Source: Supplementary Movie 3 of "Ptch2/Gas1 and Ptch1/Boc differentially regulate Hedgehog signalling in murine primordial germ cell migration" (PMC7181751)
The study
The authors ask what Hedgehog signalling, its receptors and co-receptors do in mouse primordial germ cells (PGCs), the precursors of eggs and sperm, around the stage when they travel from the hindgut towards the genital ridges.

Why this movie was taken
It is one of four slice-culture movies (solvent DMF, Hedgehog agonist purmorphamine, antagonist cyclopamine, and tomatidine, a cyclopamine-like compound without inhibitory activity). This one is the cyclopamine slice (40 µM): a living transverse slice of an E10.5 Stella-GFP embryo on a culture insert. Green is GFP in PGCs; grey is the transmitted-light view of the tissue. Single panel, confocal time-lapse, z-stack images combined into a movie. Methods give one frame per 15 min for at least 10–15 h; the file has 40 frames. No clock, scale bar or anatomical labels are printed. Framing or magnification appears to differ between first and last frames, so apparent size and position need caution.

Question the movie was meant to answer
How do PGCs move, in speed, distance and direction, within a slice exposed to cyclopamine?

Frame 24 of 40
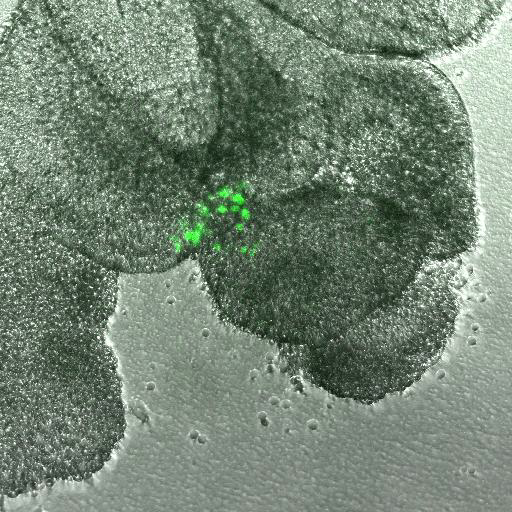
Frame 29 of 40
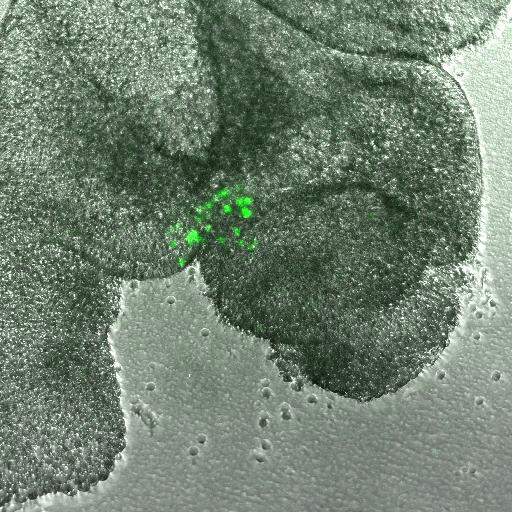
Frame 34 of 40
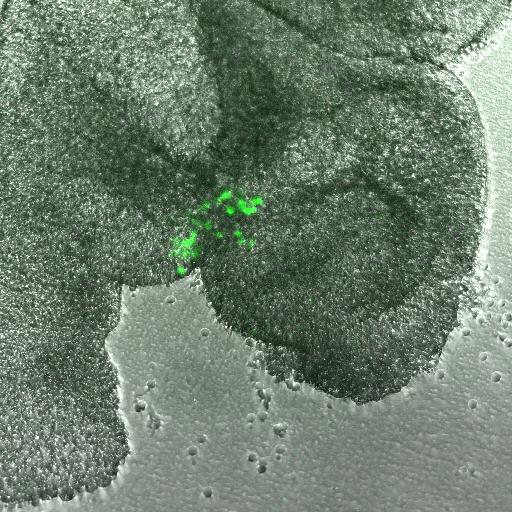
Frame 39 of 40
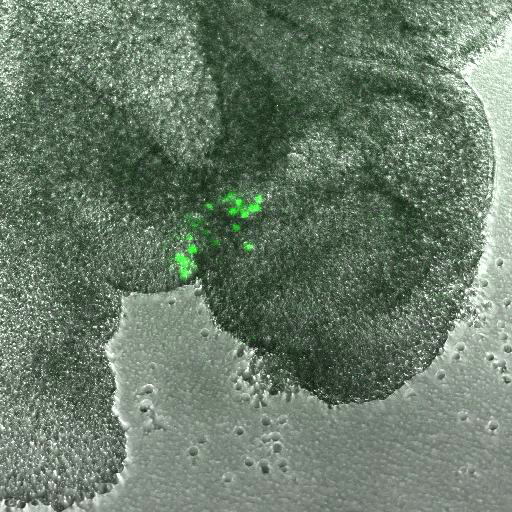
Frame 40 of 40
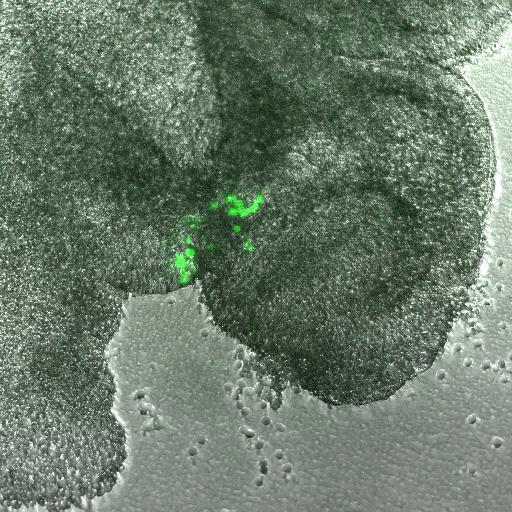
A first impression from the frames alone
The PGC band thins at its centre, leaving two groups tied to different tissue landmarks. Frames: the band is nearly continuous around frames 10-19. By frames 35-40 a compact column lies at the corner of the left body-cavity lining and a curved group lies beside the former aortic site, with only a few dim cells between. The left group descends with the lining corner, while the right group shifts slightly toward the right ridge. Established: PGCs left near the midline at this stage normally die as KIT ligand support is lost there, and PGCs also sort to the two ridges. Inference: three processes could empty the centre: the mesentery root stretching and pulling the band apart, active sorting, or selective loss of central cells. Separation along tissue landmarks fits passive stretching at least as well as migration. Left and right groups also form in control slices, so the split itself is probably not drug-specific.

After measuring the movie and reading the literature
Germ-cell band splits by ordinary two-way sorting
The band of migrating germ cells does split into a left and a right group, as in all four slices of the study; in this slice the right-hand cells move against their surrounding tissue while most of the left-hand movement is shared with it, which fits the known sorting towards the two future gonads.

At E10.5 mouse primordial germ cells leave the hindgut mesentery and sort into two populations, one for each future gonad. The first reader saw the germ-cell band in the cyclopamine slice empty at its centre and thought tissue stretching fitted at least as well as migration.

The emptying is real. The GFP-weighted gap between groups grows from 36 px at frame 10 to 49 at frame 29 and 73 at frame 40, and the central share of GFP falls from 0.20 to 0.026. Two corrections apply. Cells were already in two clumps at frame 1, and the continuous band is a transient phase. And following the same 13 of 16 spots from frame 29, the gap grows 12 px rather than 24; the rest is regrouping and dimming.

The split is not special to this drug: two groups separate in 4 of 4 slices.

To test stretching I followed the transmitted-light texture. The left lining corner sinks about 19 px in frames 29-40 and takes its tissue, and the left cells, with it. Along the band, left cells mostly share tissue motion. On the right, tissue drifts back while cells do not: 7 of 7 move outward relative to it. Net tissue separation at the tracked cells is -0.9 px against +12.2 px for the cells (p < 0.001), and the method recovers imposed stretches of the needed size. So stretching does not explain the gap in this slice, though shear explains much of the left group's descent.

This does not generalise to all slices. With fixed cells, movement beyond tissue appears also in DMF (9 cells, p = 0.04), but not in purmorphamine or tomatidine, where tissue motion accounts for most or all of the tracked separation. There the first reader's passive reading remains open.

What is untested: whether the cells are guided, whether texture and cells lie at the same depth, and whether any central cell dies. Spot number and total GFP hold steady. Some central cells dim, but so do some outer ones, and the central tissue darkens.

The source shows the separated groups in Fig. 3a and in Supplementary Fig. 3, where growth is judged only by a trunk outline. It describes bilateral single-cell migration but does not measure the gap. Published work describes arrival near the ridges with few cells left in the mesentery, clustering and midline death.

Conclusion: ordinary bilateral sorting, already known. The remaining lead, that tissue carriage differs between slices and enters unregistered speeds, rests on one slice per treatment.

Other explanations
(a) Passive tissue deformation as the main cause: about 15% in this slice. For: left corner and left group descend together, left cells mostly share tissue motion, and in the purmorphamine and tomatidine slices tissue accounts for most or all of the tracked separation (purmorphamine +5.2 to +9.5 px, tissue +5.0 to +5.4, p 0.07-0.47; tomatidine +7.7 to +11.2, tissue +7.8 to +9.2, p 0.16-0.63). Against: net tissue stretch along this band is nil in f12-20, f20-29 and f29-40 (1.00, 1.01, 0.99) and -0.9 to -1.3 px at the cells. The first reader's reading is therefore wrong for the gap here, right for the left group's descent, and plausible for two other slices.
(b) Selective central death: about 5% as main cause, about 20% as contributor; untested. For: some central spots dim (69->38, 73->45). Against: other central spots are steady (95->92), some outer spots also dim (144->75, 159->115), no fall in spot number or GFP, and central tissue darkens (82->54).
(c) Focus, opacity or grouping artefact as main cause: about 15%. Debris is fixed to 1-2 px, so not zoom; but about half of the centroid gap is regrouping and dimming, and the early band probably reflects flattening.
(d) A split caused by cyclopamine: under 5%; it is seen in 4 of 4 slices.

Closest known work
Nearest: PMC7181751 (source, opened): same movie, bilateral movement and separated groups shown in Fig. 3a and Supplementary Fig. 3. What is left: only the gap measurement and the local tissue subtraction in one slice per treatment.
PMC3188585 (passages opened): E11.0 Stella-GFP slices; PGCs slow and coalesce in the ridges; states that Steel factor loss in the midline at E10.5 kills PGCs left there. Same: clustering, midline context. Differs: stage, no local strain analysis in the passages read.
PMC3652777 (passages opened): at E10.5 most PGCs have reached the ridge region and few remain in the mesentery, even without ridges. Same end state; fixed embryos.
PMC12409985 (passages of the 2025 review opened): how mesentery and hindgut morphogenesis may affect PGC migration; blocking E-cadherin reduces coalescence in E10.5 slices. It cites Molyneaux 2001 and Runyan 2006, neither opened by me.

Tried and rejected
Drift or zoom: rejected, debris is fixed. Passive stretch as sufficient cause of the gap in this slice: not supported. Cyclopamine-caused split: rejected. My own earlier claim that PGC separation exceeds tissue stretch in all four slices: holds only for GFP-weighted centroids; with fixed cells it holds in cyclopamine and DMF, not in purmorphamine or tomatidine, so it is withdrawn. The per-cell slope test was significant only in cyclopamine (p = 0.002), and not in DMF, purmorphamine or tomatidine (p 0.26, 0.20, 0.89). Overall PGC loss: not seen, but the test is weak because cells overlap. Scale bar not used; all in pixels. Searches did not return the 2001 and 2006 primary papers.

